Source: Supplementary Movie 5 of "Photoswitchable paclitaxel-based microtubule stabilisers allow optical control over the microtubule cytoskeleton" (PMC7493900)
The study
The authors make taxane compounds carrying a light-switchable azobenzene group and test in cells whether light can be used to control their action on microtubules.

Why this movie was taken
It belongs to the subcellular experiments in cultured primary hippocampal neurons (9 days in vitro; called rat in the main text but mouse in the methods). The neuron expresses EB3-tdTomato (shown in grey), which labels the growing ends of microtubules, seen as moving comets. The label "DMSO" marks the solvent-only recording (1% DMSO, no switchable compound), made before compound was added to the same neuron. A small region on one process, outlined in blue here (the paper calls it violet), is pulsed with 405 nm light; the rest of the cell is not targeted. The inset at top right appears to be an enlargement of that region. Spinning-disk confocal, one image every 4 s for 10 min; the printed clock runs from 00:00 to 10:00 (min:s). Scale bar 20 µm.

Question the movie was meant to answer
Without the compound, does local 405 nm light affect EB3 signal or comet movement in the lit region, compared with the rest of the neuron?

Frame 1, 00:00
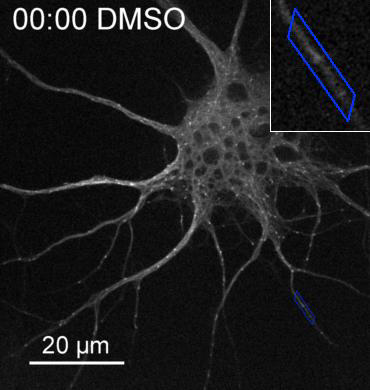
This neuron keeps remodelling its microtubule network, whose tracks carry cargo between the cell body and its many branching processes. Microtubules lengthen mainly by adding GTP-tubulin at their plus ends. EB3-tdTomato binds the newly added stretch and falls off as the lattice matures, so each growing end carries a short comet that fades when growth stops. In other work, maturing hippocampal dendrites show comets running both ways, while axonal comets run almost only outward (PMC2717962). Taxanes stabilise the lattice and suppress normal plus-end dynamics, depleting comets. With solvent alone, this recording tests whether 405 nm light by itself stops growth, damages the process or bleaches tdTomato.

At the start, the neuron has bright EB3 puncta in the soma and along the processes, consistent with many ends growing at once, although one frame cannot show movement. The haze between them is probably unbound EB3 plus some bound along the lattice. Rounded compartments that exclude EB3 crowd the soma; they are probably vacuoles, perhaps a sign of stress already present before drug. The target holds roughly 6.5 µm of a thin distal branch, where the inset shows faint EB3 with two brighter spots. With so few ends there, comet counts will fluctuate by chance, making the untargeted branches an important reference.

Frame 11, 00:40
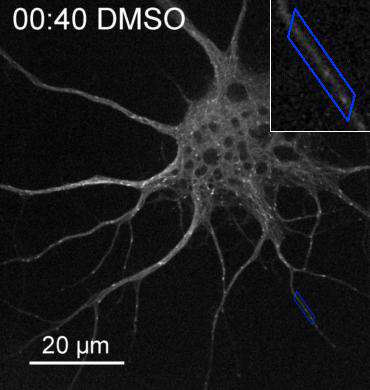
Microtubules in the targeted branch keep growing during these first 40 seconds, confirming that at least some of the spots in the opening view were true EB3 comets. The brighter one advances about 3.3 µm away from the soma in 24 seconds, roughly 0.14 µm/s, which is slower than the mean near 0.22 µm/s reported for EB1 comets in hippocampal dendrites older than 7 days in vitro (PMC2717962). A comet in the untargeted sister branch runs outward at much the same pace, so the modest speed belongs to this neuron, not to the lit stretch. A bright end also enters from the parent branch at about 00:24 and slows about 1 µm inside, while two others are still in the outer half at 00:40. EB3 can therefore still load onto newly polymerised tubulin here; no blockade or obvious bleaching is visible, although the times of the 405 nm pulses are not marked.

The comets I can follow in the target all run outward, so growing plus ends face the tip, but this few cannot show whether the branch is axonal or a distal dendrite. In the soma and untargeted branches, EB3 puncta also change position between frames, so growth continues cell-wide. The vacuole-like compartments persist without obvious enlargement, so they do not signal rapid deterioration.

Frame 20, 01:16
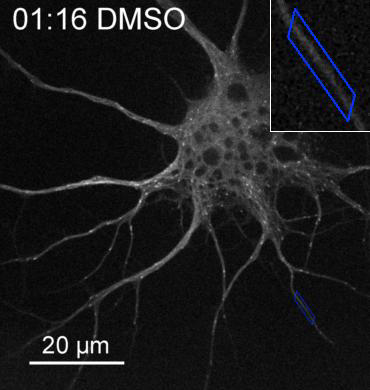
The targeted stretch passes from active microtubule growth into a lull. One plus end in the soma-facing third brightens at 00:48 and 00:52, advances only a few tenths of a micron, then loses its EB3 by about 01:04, so it stopped growing inside, probably through pause or catastrophe. Others in the outer half keep running outward and reach the edge, and EB3 lingers just beyond it until about 01:12, so they probably grew out. By 01:16 EB3 forms a faint, fairly even line with no distinct comet.

This need not be an effect of 405 nm light: a thin branch holding only one or two growing ends will sometimes have none. The remaining EB3 line argues against severe bleaching and shows the branch is intact, though a modest loss would be hard to see at this signal level. If light were suppressing growth, the gap should last; new comets would favour chance.

Elsewhere growth continues, with EB3 puncta changing position in the untargeted branches and clustering densely where dendrites leave the soma, probably because many microtubules funnel through there. The vacuole-like compartments remain stable.

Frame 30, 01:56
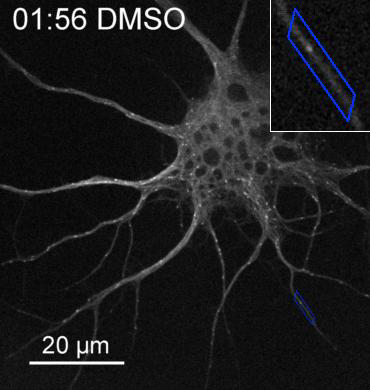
Microtubule growth resumes in the targeted branch, ending the lull. Apart from faint EB3 in the outer half from about 01:36, the stretch stays almost free of distinct comets until about 01:40. A spot lies just over 1 µm outside the soma-facing edge at 01:32, is inside by 01:44 and has moved a further 1.4 µm by 01:56, when it is the brightest point in the stretch. Its pace of about 0.12 µm/s is close to the earlier comets and again directed toward the tip. Because EB3 can be followed across the edge, the plus end most likely grew in from the parent branch.

The return favours chance sampling of a few growing ends over lasting suppression by 405 nm light. EB3 still marks a plus end extending inside the lit region, so neither tubulin addition nor EB3 binding is blocked there. Because the pulses are unmarked, a brief pause after one cannot be excluded.

In the untargeted sister branch, one clear comet runs the other way, covering about 3.5 µm toward the soma from 01:20 to 01:52 (0.11 µm/s). Growing ends of both orientations there make this process more likely a dendrite than an axon. The vacuole-like compartments are essentially unchanged.

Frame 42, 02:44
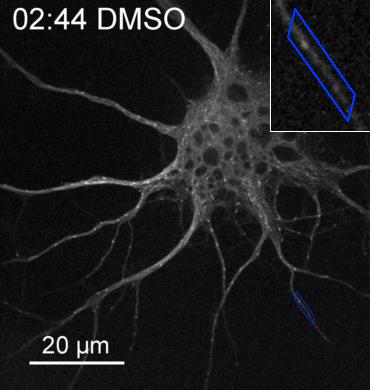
A microtubule in the targeted branch finishes one growth run, and another enters from the soma side. The comet seen at 01:56 keeps moving outward for nearly 2 µm until 02:12, near 0.12 µm/s, so growth inside the lit stretch is steady. By 02:20 it has faded near mid-stretch, too far from the outer edge to have grown out at that speed. The plus end therefore probably paused or underwent catastrophe, losing its EB3 cap, although drift out of focus would look similar. A different, fainter end lingers close to the outer edge at 02:20–02:24. Such pauses and endings are normal for dynamic microtubules and do not by themselves implicate 405 nm light.

EB3 then brightens just outside the soma-facing edge at 02:28, appears faintly inside at 02:36, and is about 1.5 µm inside by 02:44. These steps fit one plus end growing in at about 0.15 µm/s. This second arrival further weakens the case for lasting suppression. EB3 puncta keep changing position in the soma and dendrite bases.

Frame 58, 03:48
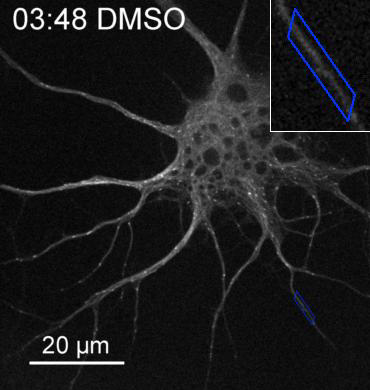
Microtubule growth in the targeted branch falters and then runs along much of the lit stretch. The end that entered by 02:44 slows to well under half its earlier pace and loses its distinct EB3 at about 03:00. At 03:08 a bright comet appears slightly behind that point. It could be the same microtubule rescued after a short loss of length, or a neighbour; EB3 alone cannot tell. It then grows steadily, passing mid-stretch by about 03:24 and lying in the outer third by 03:36, so it covers about 3.5 µm in 28 seconds, near 0.12 µm/s, again toward the tip. At 03:48 EB3 is slightly brighter just beyond the outer edge, where this plus end should be, so it probably grew out rather than stopping inside. A fainter end moves outward behind it from about 03:36.

A speed matching the earlier runs argues that 405 nm light without compound is not progressively slowing tubulin addition, and the contrast of this comet argues against strong bleaching of tdTomato. EB3 puncta keep turning over in the soma and dendrite bases, with a few especially bright ones at one base by 03:48, while the vacuole-like compartments stay broadly stable.

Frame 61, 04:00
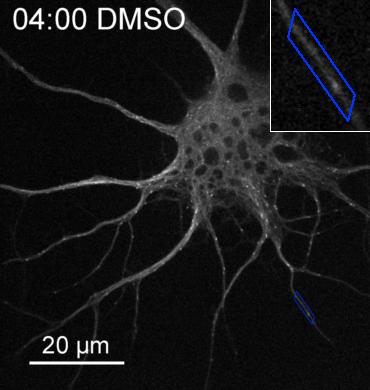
The targeted branch hands over from one growing microtubule to another within a few seconds. The earlier comet did grow out: its EB3 spot lies just beyond the outer edge at 03:48, is about 0.5 µm farther toward the tip at 03:52, and can be followed to about 1.5 µm past the edge at 03:56. Crossing the lit stretch therefore did not end this microtubule's growth. A second plus end becomes visible just past mid-stretch at 03:52, brightens by 03:56 and reaches the outer third by 04:00. It advances about 1.1 µm in 8 seconds, near 0.14 µm/s and again outward.

I could not trace this second comet firmly from the soma-facing edge. It may be the faint end seen behind the first one, brightening as it speeds up, or a stalled plus end rescued here. Its brightening inside the lit stretch shows that EB3 can still accumulate on a growing end there.

The especially bright EB3 puncta at one dendrite base have moved or faded, so growth continues to turn over outside the target too.

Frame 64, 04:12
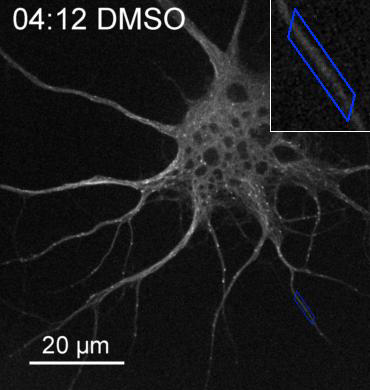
The second growing microtubule in the targeted branch ends its visible run inside the lit stretch. Its EB3 comet advances another 0.4 to 0.5 µm toward the tip by 04:04, still near 0.11 µm/s, but it is already smaller and dimmer, and by 04:08 it is gone. It was then more than 1 µm short of the outer edge, so it could not have grown out at that pace. The plus end probably paused or underwent catastrophe and shed its EB3 cap within seconds, although a slip out of focus would look similar.

A local 405 nm effect cannot be ruled out for this one ending, but the comet before it crossed the same stretch and left it, so the region does not consistently stop growth. The diffuse EB3 line remains, arguing against strong bleaching. Meanwhile EB3 puncta keep turning over outside the target, with several bright ones in the dendrite base that leads toward this branch, so growing ends remain plentiful upstream.

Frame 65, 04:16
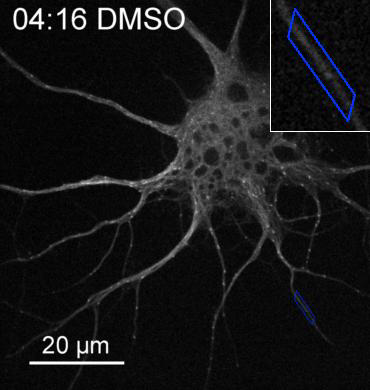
The neuron's microtubules changed little in these 4 seconds, as their growth rate predicts. At the pace of the earlier comets, a plus end grows only about 0.5 µm in this time, and puncta in the soma and dendrite bases shift or swap by no more than in any other pair of successive images. The whole picture is simply displayed darker from this frame, background included, so this is neither a loss of EB3 nor a burst of growth.

In the targeted stretch, EB3 is slightly more concentrated just past the middle. This could be a microtubule resuming growth, but the spot is barely above the diffuse line and needs to move outward to count as a comet. It lies well behind where the last comet faded, so it is probably not that same plus end continuing. The EB3 line persists, with no sign of abrupt bleaching or damage from 405 nm light.

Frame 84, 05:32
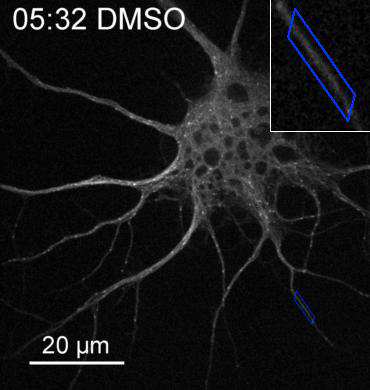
A slowly growing microtubule and several quicker ones share the targeted branch. The faint spot just past mid-stretch at 04:16 creeps outward with small irregularities, reaching about 0.7 µm farther by 04:36 and the outer edge by 05:16. That is about 2.5 µm in a minute, near 0.04 µm/s or a third of the usual pace, so it probably marks a plus end growing slowly or through repeated pauses; overlapping weak ends could mimic this. A brighter comet appears nearer the soma at 04:44 and advances about 0.7 µm by 04:48 before losing its EB3. Another EB3 spot enters from the parent branch at about 05:08 and fades just inside, and a further end grows from mid-stretch at 05:12 into the outer half by 05:20, then dims.

Because ordinary comets run beside the slow one, 405 nm light is not slowing every end here; one slow end could still reflect local damage, but slow growth also occurs by chance. The weak spot at the outer edge at 05:32 fits the slow end better than the 05:20 comet.

Somatic and dendrite-base puncta keep turning over, and the vacuole-like compartments remain stable.

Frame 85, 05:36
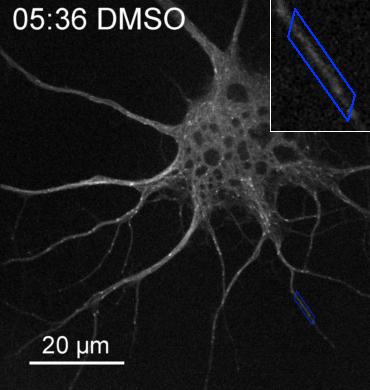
A microtubule in the targeted branch probably keeps growing out of the lit stretch while another end becomes more distinct behind it. The weak EB3 spot at the outer edge at 05:32 is replaced by faint signal just beyond it, a step of about 0.4 µm, which fits outward growth near 0.1 µm/s. About 1.5 µm behind the edge, EB3 condenses into a brighter patch slightly farther out than the comet that dimmed after 05:24. This may be that plus end resuming growth toward the tip, but it needs another step to count as a comet.

The soma and dendrite bases, including a fine process beside the soma, look clearer only because the whole picture is displayed brighter from this frame, background included. Their EB3 puncta number about the same as 4 seconds earlier, so this is not a burst of growth. No abrupt bleaching or local damage is visible.

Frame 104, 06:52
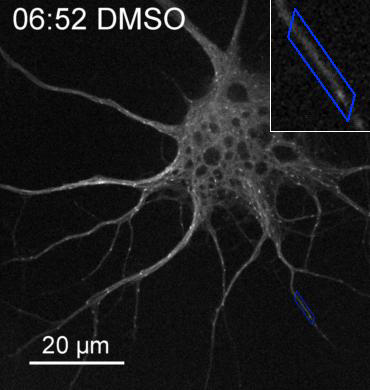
The targeted branch keeps recruiting growing microtubules nearly seven minutes into the recording. The EB3 patch seen at 05:36 was a real plus end, close to the outer edge by 05:44–05:52, with a second end about 1.5 µm behind it. By 06:00 the inner part of the stretch is quiet, but growth goes on at its outer end: one spot reaches the edge at 06:04–06:12 and another lies just beyond, farther out by 06:16, so these ends left by growing toward the tip.

A new comet starts near mid-stretch at 06:24 and advances about 1.4 µm by 06:36, near 0.12 µm/s. A second bright one appears behind it at 06:48 and has moved outward by 06:52, when the first accounts for the EB3 now beyond the outer edge.

Comets this distinct so late argue against cumulative 405 nm suppression or strong tdTomato bleaching. Beyond the target, a faint comet appears to run back toward the soma between 05:40 and 06:04, which would mean that growing ends here do not all face the tip. EB3 puncta keep turning over in the untargeted dendrite bases, and the vacuole-like compartments remain stable.

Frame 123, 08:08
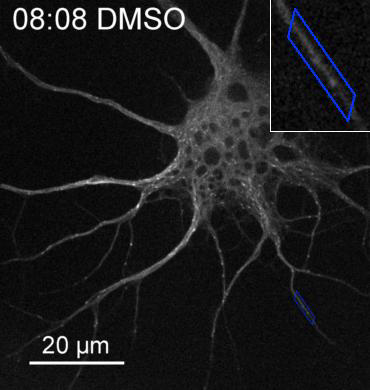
A microtubule now grows from the parent branch into the targeted stretch, the clearest support so far for the earlier suggestion that plus ends are supplied from the soma side. The end seen at 06:52 reaches the outer edge region by 07:00, stalls there until about 07:12, then EB3 reappears beyond the edge at 07:20 and moves on toward the tip, so it probably paused and resumed. Meanwhile EB3 is already approaching in the parent branch. It lies just outside the soma-facing edge at 07:28, is inside by 07:36, turns very bright before mid-stretch at 07:52 and reaches the outer half by 08:08. This is about 5 µm in 40 seconds, near 0.13 µm/s, matching the early comets. A second bright comet runs ahead of it at 07:36–07:40 and then loses its EB3, and a weak one follows behind at 08:08.

The main comet is dimmer by 08:08 but still advancing, perhaps as its EB3 cap shortens or it leaves focus. Such a run eight minutes in argues against cumulative slowing or strong bleaching by 405 nm light. EB3 puncta keep turning over at the untargeted dendrite bases, and the vacuole-like compartments remain stable.

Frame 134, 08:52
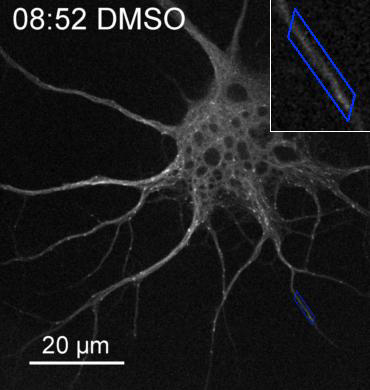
The targeted branch still carries several growing microtubules toward its tip. The end that had dimmed by 08:08 keeps going, but more slowly: it advances about 1.2 µm by 08:24, near 0.08 µm/s, with a weaker end following behind it until about 08:20. EB3 beyond the outer edge at 08:20–08:24 is too far ahead to be this one and belongs to another end already leaving.

A brighter EB3 comet appears near mid-stretch at 08:32 and is bright again 1.5 µm farther out at 08:40. It then fits spots close to the outer edge at 08:48 and 08:52, so it covers about 2.8 µm in 20 seconds, near 0.14 µm/s. A second end trails it by about 1 µm at 08:48 and 08:52, which makes the outer part of the stretch the brightest.

Growth is therefore not lost nearly nine minutes in, and although one end slowed, the next ran at the usual pace, as expected if 405 nm light alone is harmless. EB3 puncta keep turning over in the untargeted dendrite bases, and the vacuole-like compartments remain broadly stable.

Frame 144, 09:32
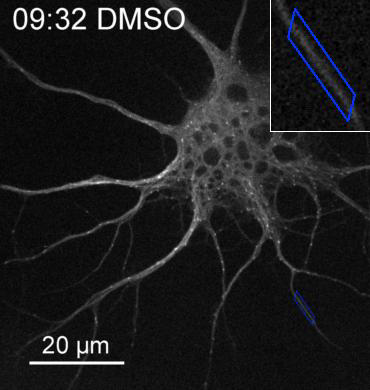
A microtubule near the outer end of the targeted branch makes one more visible growth run before the stretch quietens again. The EB3 that was brightest there at 08:52 has lost its contrast by 09:00, so those plus ends probably grew out or shed their caps. Only weak EB3 follows, including one faint spot that seems to move outward from 09:08 to 09:16, until a distinct comet stands about 1 µm inside the outer edge at 09:24. It is at the edge by 09:28 and gone by 09:32, which fits an exit at about 0.14 µm/s, although catastrophe there is possible. I could not trace this end in from the soma side.

The stretch looks dimmer at 09:32, but the comet eight seconds earlier suggests a lack of growing ends rather than strong bleaching, and the diffuse EB3 line between comets is no fainter than early in the recording. EB3 puncta also turn over in the soma and untargeted dendrite bases, while the vacuole-like compartments remain stable.

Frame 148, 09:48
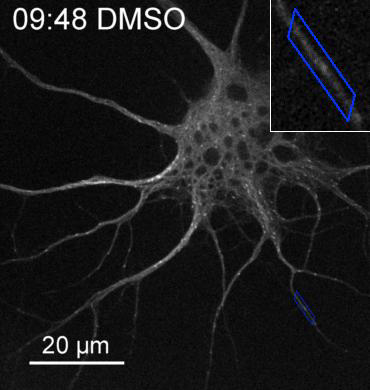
EB3 builds up again in the targeted branch almost ten minutes in, which supports the view that the dim stretch at 09:32 lacked growing plus ends rather than usable tdTomato. Faint EB3 lies about 0.8 µm beyond the outer edge at 09:36, where steady growth would have carried the comet seen at 09:24, so that microtubule probably grew out. The stretch then holds only a faint line at 09:40.

By 09:48 a bright EB3 spot stands at mid-stretch. It is not traceable from the soma-facing edge, so it could be a rescued or newly focused plus end, and must move to count as a comet. Another spot, just beyond the outer edge at 09:44 and barely farther at 09:48, may be a slow or paused end.

EB3 puncta still turn over in the untargeted dendrite bases and the soma, about as many as at 09:32, and the vacuole-like compartments persist.

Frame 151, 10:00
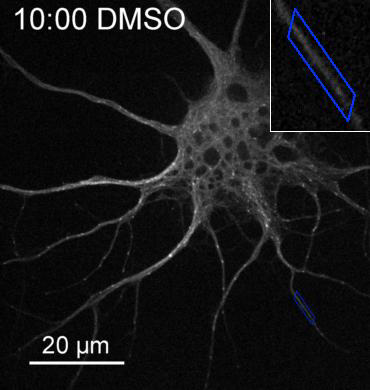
A microtubule in the targeted branch makes a brisk growth run in the last seconds, then slows or loses its EB3 cap. The spot seen mid-stretch at 09:48 is a true comet: it sharpens by 09:52 and is about 1.5 µm nearer the tip by 09:56, roughly 0.19 µm/s, as fast as any run here. At 10:00 only a weaker spot remains slightly farther out, more than 1 µm short of the outer edge, so the plus end probably paused, began catastrophe or slipped from focus. This last frame is displayed darker throughout, so the general dimming is not a loss of EB3.

Across ten minutes, then, the lit stretch alternates between brief lulls and outward runs without lasting loss of comets or progressive slowing: the prevailing comet speed is about 0.12 µm/s in the first half and 0.14 µm/s in the second, like that in untargeted branches. The diffuse EB3 line in the target does not fade. EB3 puncta still turn over in the untargeted dendrite bases, and the vacuole-like compartments persist. In this neuron, 405 nm light without compound leaves plus-end growth intact, though small changes in comet number would need more cells.

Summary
Dynamic microtubules renew this neuron's transport tracks by adding tubulin at their plus ends, where EB3-tdTomato binds the newly added stretch and is lost as it matures or growth stops. Throughout the ten minutes, EB3 puncta turned over in the soma and dendrite bases. The thin targeted branch held only a few growing ends, so it alternated between runs and lulls. Comets ran outward early (00:00–00:40), were absent around 01:16–01:32, then returned, the next end growing in from the parent branch. Clear runs followed at 03:08–03:48, 07:28–08:08 and 09:48–09:56, mostly at about 0.12–0.14 µm/s, the last near 0.19 µm/s. One end crept at about 0.04 µm/s (04:16–05:16) while faster ones ran beside it. Some ends grew out toward the tip (03:48–03:56), others faded inside the stretch (02:20, 04:08), probably through pause or catastrophe, and one probably paused at the outer edge and resumed (07:00–07:20). The branch stayed intact, and the soma's vacuole-like compartments remained broadly stable.

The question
Local 405 nm light without compound caused no lasting loss of comets, progressive slowing or detectable EB3 bleaching. The prevailing comet speed in the lit stretch was about 0.12 µm/s in the first five minutes and 0.14 µm/s in the last five, against 0.12–0.14 µm/s in two untargeted branches, and the diffuse EB3 line there did not fade. In the paired recording with compound (Supplementary Movie 6), moving comets largely vanish from this stretch after about three minutes, so such an effect would have been visible here. The movie argues well against a strong light effect in this neuron, but pulse times are unmarked, there is no unlit period and comets are few. Abrupt overall darkening (04:00–04:08, 04:16–05:32, 10:00) is a display change, not EB3 loss. Brief pauses or small changes in comet number need more neurons.

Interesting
First, the comets I could follow inside the target ran outward, yet the untargeted sister branch carried clear soma-directed comets (01:20–01:52, 05:24–05:52), and a faint one seemed to run back beyond the target (05:40–06:04). Mixed directions are typical of dendrites and rare in mature axons (PMC2717962), so this is probably a dendrite whose dynamic ends mostly face outward. I am fairly sure for the sister branch, less for the target; MAP2 and ankyrin-G staining would test it.

Second, large EB3-excluding compartments persist in the soma from 00:00 to 10:00, with little change in total area, whereas the other neuron in this study (Supplementary Movie 7) lacks them. They could be swollen endolysosomes, which crowd hippocampal neurons when PIKfyve is inhibited (PMC3609765), or macropinosomes. Their presence is clear, but their nature is a guess. LAMP1 or dextran labelling would help; stressed cells might respond differently to drug.

Third, the targeted branch's visible tip wavers for nine minutes about 6–8 µm beyond the target, shortest around 07:00–08:00, then reaches roughly 1–2 µm farther at the end than at the start. It may have extended, perhaps helped by outward microtubule growth, but a faint tip moving into focus is equally plausible, so confidence is low. A membrane marker and z-stacks would distinguish these.

